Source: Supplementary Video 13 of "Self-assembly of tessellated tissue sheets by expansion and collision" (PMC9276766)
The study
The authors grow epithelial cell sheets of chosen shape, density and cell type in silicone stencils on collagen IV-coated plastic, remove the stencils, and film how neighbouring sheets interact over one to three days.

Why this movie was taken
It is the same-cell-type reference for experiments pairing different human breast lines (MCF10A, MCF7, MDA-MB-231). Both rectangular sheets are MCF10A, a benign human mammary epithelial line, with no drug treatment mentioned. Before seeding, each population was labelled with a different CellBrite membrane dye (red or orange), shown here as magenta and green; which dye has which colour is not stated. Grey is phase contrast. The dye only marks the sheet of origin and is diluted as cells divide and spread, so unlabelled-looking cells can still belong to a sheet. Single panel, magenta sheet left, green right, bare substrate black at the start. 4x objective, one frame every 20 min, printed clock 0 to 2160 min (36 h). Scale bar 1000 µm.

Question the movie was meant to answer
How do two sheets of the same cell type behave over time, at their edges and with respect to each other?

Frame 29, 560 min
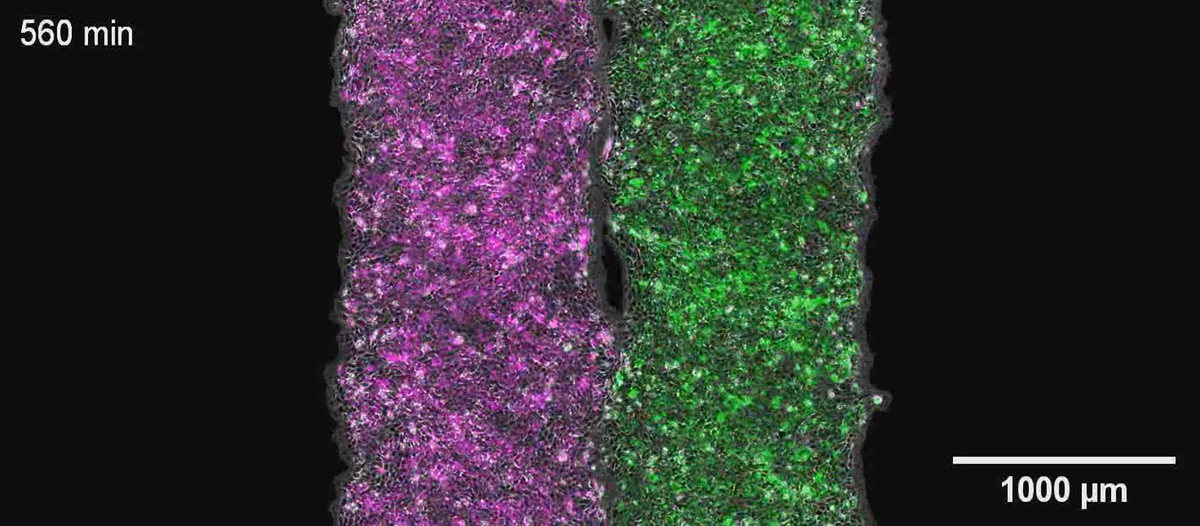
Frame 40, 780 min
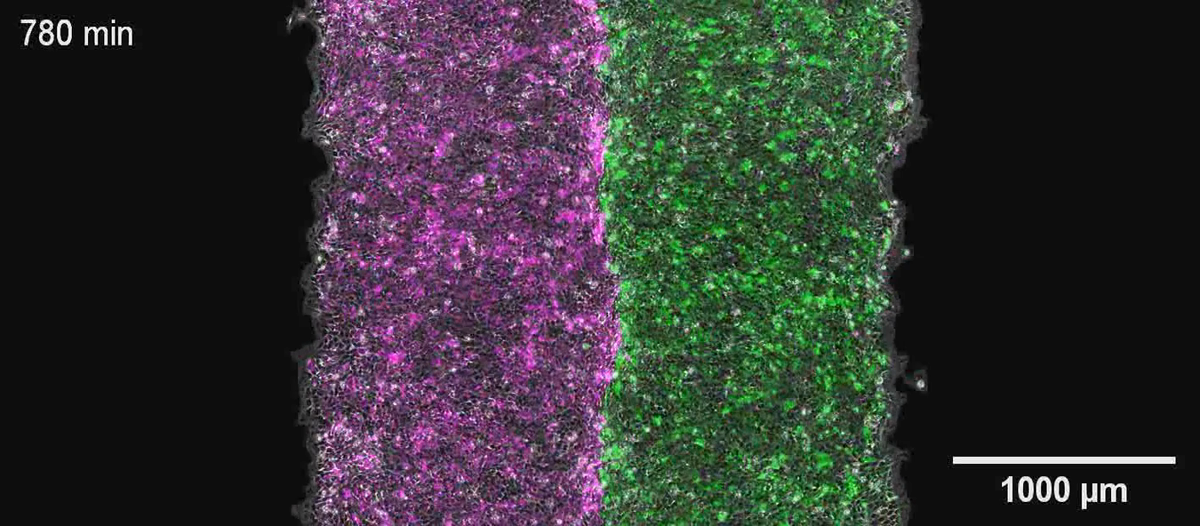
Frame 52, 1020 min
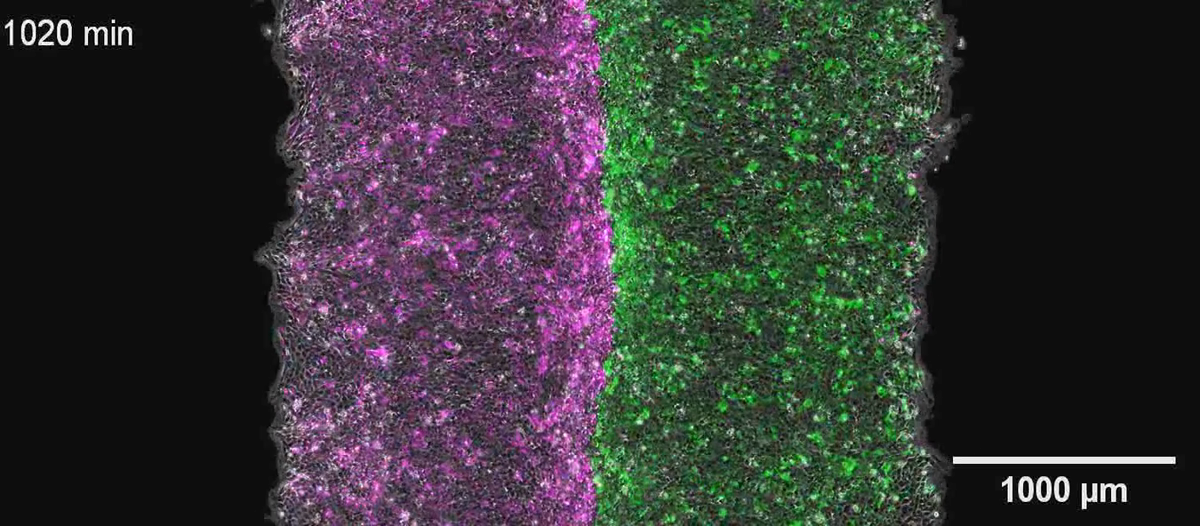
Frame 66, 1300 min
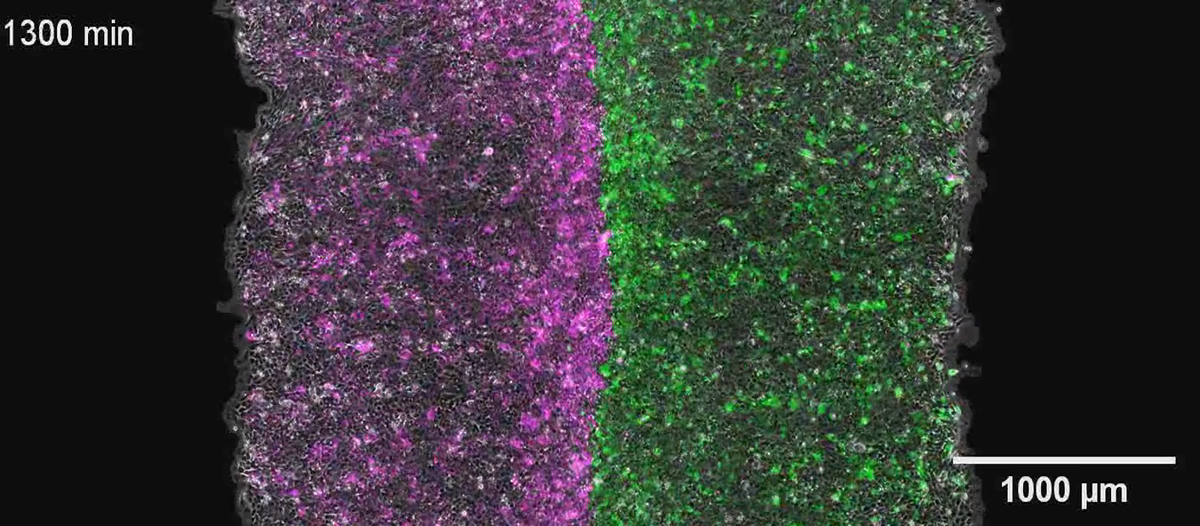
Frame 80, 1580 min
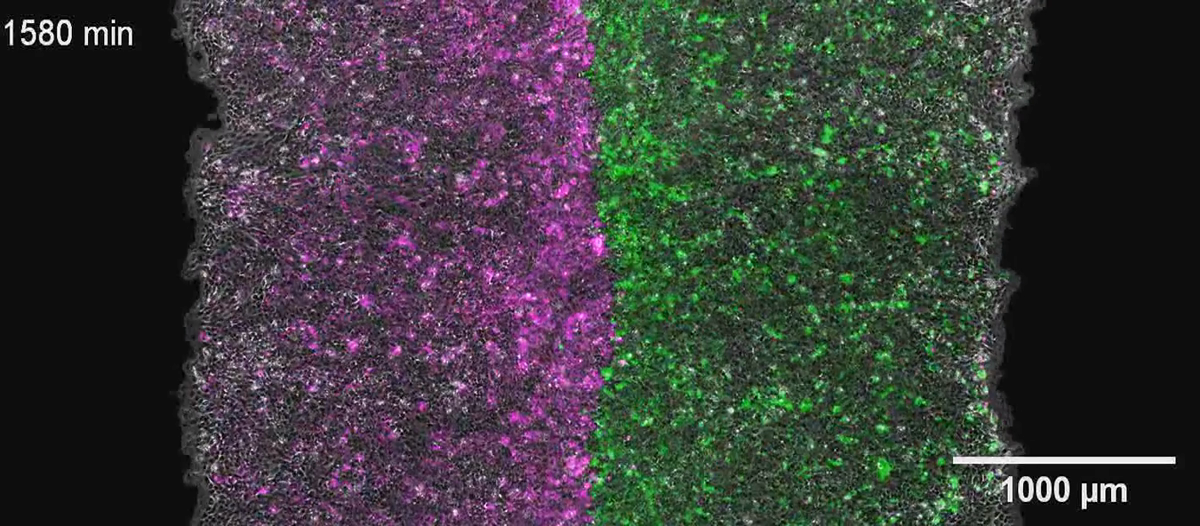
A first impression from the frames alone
The middle compacts after contact, then reverses and is drawn open hours later while the seam stays still. Seen: after closure (about 680 min), followers keep moving toward the stalled seam and a dye-bright band builds up. Flank cells stop at about 1000-1100 min and then drift outward, and the band broadens and loses contrast from about 1250 min. Free edges hold or gain speed throughout. Established: collisions can raise local density, and in free epithelia outward motion spreads inward from the edge. Inference: a crowding wave runs back from the seam and is then overtaken by an outward pull arriving from the free margins about 1.3-1.5 mm away. If so, the seam must carry tension late in the movie without opening. The background does not predict the reversal or its delay. Alternatives are pressure relaxation of the crowded band itself, or a time-dependent rise in motility unrelated to the edges.

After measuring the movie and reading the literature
Colliding cell sheets pile up, then back off
When two identical breast-cell sheets meet, cells behind the meeting line keep arriving for about six hours and squeeze into just over half their former width, then turn round and drift outward, but where the turn begins differs between the two sheets.

The cause of the reversal cannot be settled here: there are no force, nuclear-density, width or blocked-edge data, and the one kinematic test available, the order of reversal, splits between sheets.

What is seen is solid for one movie. The sheets meet at about 620-680 min. In 2 of 2 sheets, cells behind the stopped line keep arriving for roughly six hours, and tissue within 200 µm of the seam shortens to 0.56-0.60 of its width. Flow turns outward at about 1000-1100 min, peaks near 11 µm/h about five hours later and declines, while the strip recovers to 0.86-0.89. The seam moves no more than about 4 µm/h and the free edges speed up. The mirror symmetry excludes drift. Dye brightening agrees but is only a proxy, because dye in tracked strips was not constant.

The crowding part of the first reader's account is supported: the inward peak retreats from 150 to 320 µm. The second part, a pull arriving from the margins, is neither shown nor excluded. The magenta sheet speaks against it: cells near the seam turn first, in 4 of 4 bands, and the flank then moves faster than tissue farther out. The green sheet does not: it turns simultaneously to outer-first, and its outward speed rises with distance.

Other movies are also divided. MCF10A against MCF7 (Video 15) turns near the seam first, with an outward peak in the flank, but near-seam dye barely falls afterwards. Against MDA-MB-231 (Video 14) an outer zone reverses with no stopped seam, outer-first. Near-seam-first order is thus 2 of 4 MCF10A flanks. MDCK (Video 2) is noisy and, if anything, outer-first. Video 15 reverses later by the clock, which argues against a clock-timed change, but its free edge is also farther away, so lateness does not separate contact from an edge-borne signal. One uncontacted band in Video 16 keeps advancing.

I lean towards overpacking and re-expansion of the blocked flank (about 55%), with margin pull at about 30%.

The source paper already plots reversal in MDCK pairs (Fig. 2e) and in MCF10A facing MCF7 (Fig. 6f), and calls MCF10A pairs similar. It does not plot the MCF10A pair or describe its transient compaction. Its ref. 33, on waves after collision, could not be opened. What remains is small: a delayed retreat of MCF10A from its own kind, in one movie.

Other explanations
A. Outward pull arriving from the free margins (the proposal), about 30%. For: green is simultaneous to outer-first and stretches outward; Video 14 is outer-first; Video 15 reverses later after contact (about 580 min against 350-450) with its edge farther away (about 2.1 mm, a check, against about 1.5 mm here), as an edge-borne signal would. Against: the fixed outer limit; magenta and Video 15 order and mid-flank outward peak. Outward speed at 800-1000 µm falls before and during reversal on average, but this is weak because the edge is also receding. Seam tension was not measured.
B. Clock-timed motility change unrelated to contact, about 5%: reversal at about 1000-1100 min here (contact 620-680) but 1580 in Video 15 (contact near 1000); one uncontacted band in Video 16 keeps going outward. Partner and width also differ between movies.
C. Intrinsic velocity oscillation, about 8%: decay after the outward peak is smooth with no second reversal in 36 h, but one cycle cannot be excluded.
D. Artefact, about 2%: drift cannot give mirror-symmetric flow, and bleaching or display scaling cannot give velocity.

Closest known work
PMC9276766 (source, opened; nearest): same reversal plotted for MDCK pairs (n=5) and MCF10A-MCF7 (n=11). Left as new: measured delay, compaction and re-expansion in one MCF10A-MCF10A movie, with the two sheets reversing in different order.
Source's ref. 33 (waves of deformation and traction after boundary collision; described): likely the nearest outside work. My search did not return it; not read, so it may already cover this.
PMC12110031 (passages opened): review/theory; head-on meetings trigger repolarisation and opposite migration over hours; no sheet-pair measurement.
PMC5990758 (abstract only): backward velocity waves from a free front, no collision.
PMC6589087, PMC4398973 (openings only): contact inhibition in mixed populations or single cells.

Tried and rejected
Rejected on recheck: my first claim that reversal in general begins near the seam and that the margin-pull account fails; it rested on averaging the two sheets, and green goes against it. Not run for lack of calls: per-sheet kinematics with confidence intervals, and a search by other routes for ref. 33. Cannot be run on this material: nuclear density, stress, sheet-width series, blocked edges.
Windowed 2-D PIV timed out; replaced by column-ensemble correlation. Dye rejected as a conserved tracer. Video 2 is too coarse (10.9 µm/px) for firm order. Video 16 top band is contaminated by the label and frames are 1 h apart. Velocities in the open gap, and within about 70 µm of the seam (145-µm window), are unreliable.

